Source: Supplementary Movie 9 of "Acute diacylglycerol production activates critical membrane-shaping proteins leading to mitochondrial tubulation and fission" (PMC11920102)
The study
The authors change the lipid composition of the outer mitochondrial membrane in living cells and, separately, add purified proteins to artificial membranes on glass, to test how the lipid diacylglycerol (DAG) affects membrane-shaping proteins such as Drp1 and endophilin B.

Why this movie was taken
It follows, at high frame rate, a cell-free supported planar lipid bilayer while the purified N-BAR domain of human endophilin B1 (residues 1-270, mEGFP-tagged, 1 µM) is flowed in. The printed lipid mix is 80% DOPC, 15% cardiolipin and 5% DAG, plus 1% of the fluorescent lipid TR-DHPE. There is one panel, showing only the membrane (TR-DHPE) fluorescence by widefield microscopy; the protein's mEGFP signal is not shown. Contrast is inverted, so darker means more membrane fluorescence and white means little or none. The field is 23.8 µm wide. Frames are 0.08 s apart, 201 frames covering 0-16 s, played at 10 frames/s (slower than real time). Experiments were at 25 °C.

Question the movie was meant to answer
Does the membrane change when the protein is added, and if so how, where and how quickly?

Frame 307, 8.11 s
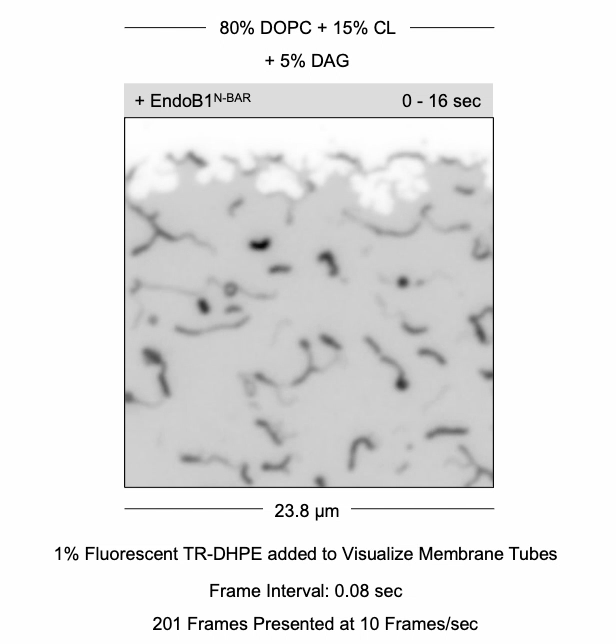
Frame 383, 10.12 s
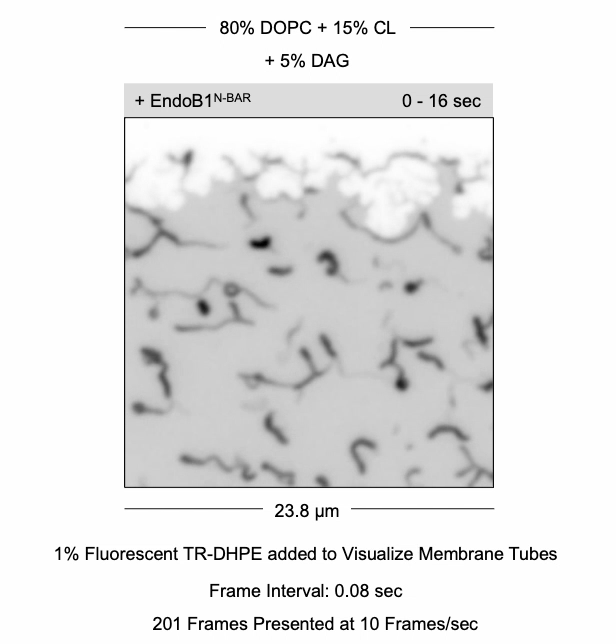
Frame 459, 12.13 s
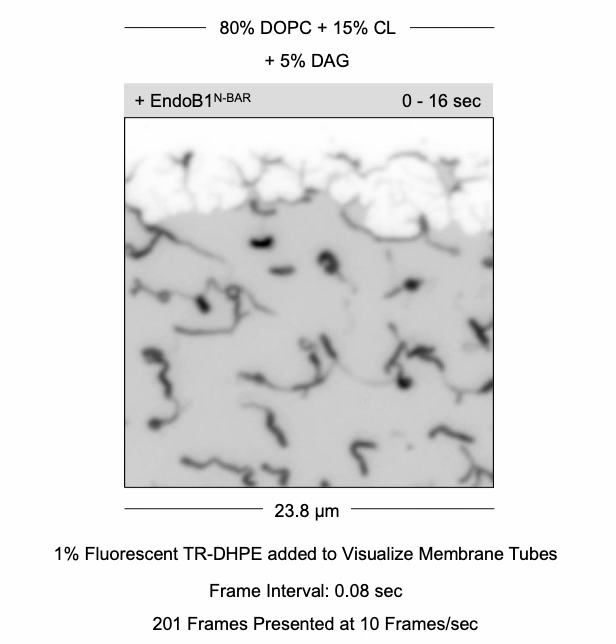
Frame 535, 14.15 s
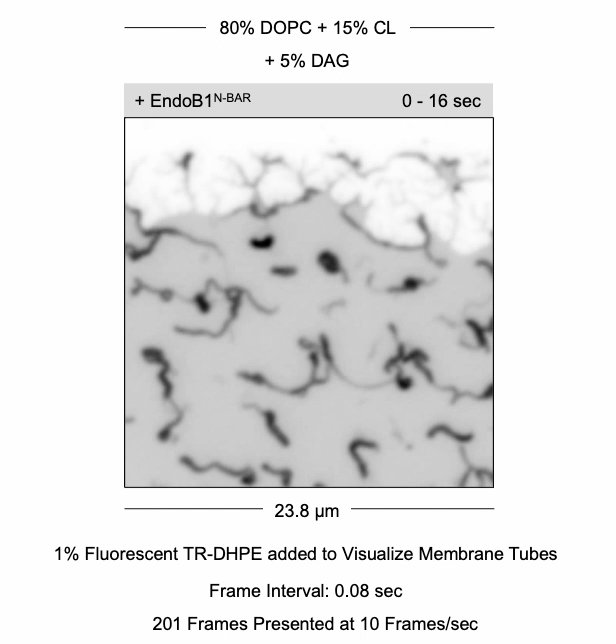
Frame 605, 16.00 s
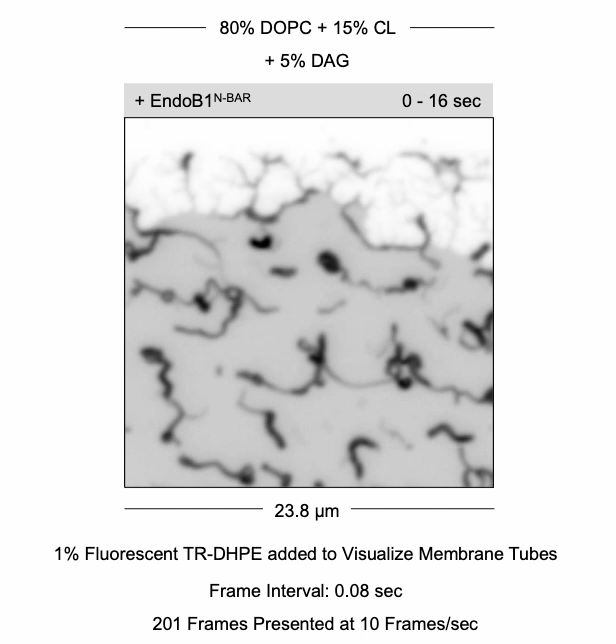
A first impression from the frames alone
Thick and thin tube states coexist on one continuous object with fairly abrupt junctions. Seen: strongly labelled short segments continue into faint threads within the same cluster. Examples are a trident arm with its long thread, a thick wavy segment joined by a thin thread to a terminal bulb, and a thick kinked rod with a faint hook at one end. These contrasts last for seconds. In an unconstrained fluid tube, radius and tension should tend to equalise. Inference: the segments may be in two states, such as dense-coated versus sparse-coated, one tube versus a folded or bundled one, or a narrow tube joined to a wider one. This could be domain-like coexistence of N-BAR coats.

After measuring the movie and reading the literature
Bright tube segments look like coiled, bundled tubes
Short, very bright stretches of membrane tube really do continue into faint threads, and in several cases the movie shows thin tubes curling up or running into each other, which is the coiling and bundling the authors already describe; two coat states on one tube were not shown.

What could not be tested comes first. Movie 9 has no protein channel, and tubules inside a thick rod are below resolution, so neither coat density nor tube number was measured here.

The contrast is real. It appears in 3 of 3 named objects and 9 of 13 interior objects at the last frame. In the named objects the thick part carries roughly four to six times the membrane signal of its thread, changing over 0.6-1 um against a 0.42 um blur, without clipping.

How do thick parts arise? In 2 objects a thin end is seen curling into a compact bright body: the trident's middle tine and the top of the wavy tube. Of five junctions tested, two form late: the bulb reaches the wavy rod between frames 281 and 291, and the trident's thread reaches the right clump for good at 441-471, depending on threshold. One is ambiguous and two were connected throughout by that test, though the images show a gap at one of them. The wavy tube was thick and thin within one object from early on. So 'assembled from separate tubes' holds for some junctions, while folding within one tube fits others.

Brightness gives a mixed answer. Two components are mildly preferred, even after thinning at frame 605 (median delta BIC 7.4; indecisive at 311), which leans towards the reader. But the upper component climbs from 4.0 to 7.2 single-tube equivalents, as accumulation would, and the kinked rod gains membrane gradually.

In Movie 11, which also contains Drp1 and GTP, bright and dim parts of the same object show no consistent difference in protein per membrane (medians 0.79-1.17, 9-15 objects per frame, p 0.055-0.98). At one frame 4 of 9 objects had less protein in the bright part. This is too weak to exclude modest differences. The IRSp53 case, the known example of domains on one tube, has protein-rich narrow and nearly bare wide parts.

Width does not decide: the rod is 8.5-8.9 px against 6.5-7.7 px for threads, as a wide tube, ribbon or loose coil would all give.

The source paper already explains this movie as tubules likely coiled on themselves and neighbours coalescing into bright bundles, marked on a hook in this field. The reader listed 'folded or bundled' as one option; the evidence favours it, at about 75%. The coat-domain option is unsupported but not excluded. The claim covers this one field. Left as new are only rough numbers on a published reading.

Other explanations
1) Dense/sparse coat domains on one tube, ~8%. For: mild two-component preference that survives thinning; abrupt junctions; some thick-thin objects are continuous from the start (wavy tube at frame 151, left-middle trident). Against: Movie 11 per-object bright/dim ratio-of-ratios medians 1.10, 0.79, 0.97, 1.17, 1.03 (frames 45, 50, 55, 60, 70; 9, 9, 13, 14, 15 objects, same objects partly repeated; p 0.057-0.98 by rounding 0.055-0.978); drifting brightness level. Not excluded: at frame 50, 4 of 9 objects had a clearly lower ratio in the bright part (p 0.055), at frame 60, 4 of 14 had a clearly higher one, and IQRs span 0.58-1.5; Drp1, GTP and 0.1 uM protein differ from Movie 9.
2) A truly wide tube joined to a narrow one, ~13%. For: rod FWHM 8.5-8.9 px vs 6.5-7.7 px for threads, about what a 150-200 nm-radius cylinder would give. Against: ten times the reported single-tubule radius; width stays flat while content rises 10->13; folding is visible in 2 objects. A ribbon or loose coil predicts similar width, so width does not decide.
3) Focus, saturation or frame artefact, ~4%. Against: thick and thin parts lie side by side for seconds, no interior clipping, bilayer level changes only slowly (48->56). Unknown display gamma/offset makes tube counts approximate.

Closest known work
Nearest: PMC11920102 (source, opened): same movie and objects, same explanation. Left as new: only rough numbers for brightness contrast, timing of some joins, and a weak Movie 11 ratio test. 
PMC4634128 (opened, passages): IRSp53 I-BAR phase separates into protein-rich narrow and nearly bare wide domains on one pulled tube; nearest to the reader's domain idea, different protein, geometry and measured protein contrast. 
PMC11799418 (opened, passages): endophilin B1 cryo-EM, scaffolds on tubes varying in diameter; no coiled bundles on supported bilayers in passages read. 
PMC5663480 (opened, passages): endophilin and dynamin on tubules from lipid sheets; thicker look attributed to co-assembly. 
PMC4956757, PMC5576516: abstracts in search results only, not opened.

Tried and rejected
Checks: brightness distribution contaminated by border, flank and scale-bar line; replaced by 23. A check: loose Movie 11 panel bounds; replaced by 24 (pooled ridges; slope 0.77-1.05, r 0.85-0.92, frames 45-70) and 39 (per object). The pooled test's faintest fifth ran 0.80-1.37, noisy. Movie 10 ratio unusable (FRAP, negative values). A check bulb join lacked a border mask; rerun in 39 with the same timing. Late '0' values for rod-bulb in a check (frames 531-601) occur after the bulb moves to the edge of its fixed search box and are not read as separation, since the images show it attached. Growth curves showed no clean quantal joins (25). My earlier statements that all trident tines started apart and that the pieces arise as separate tubes in all three objects were too broad and are withdrawn.

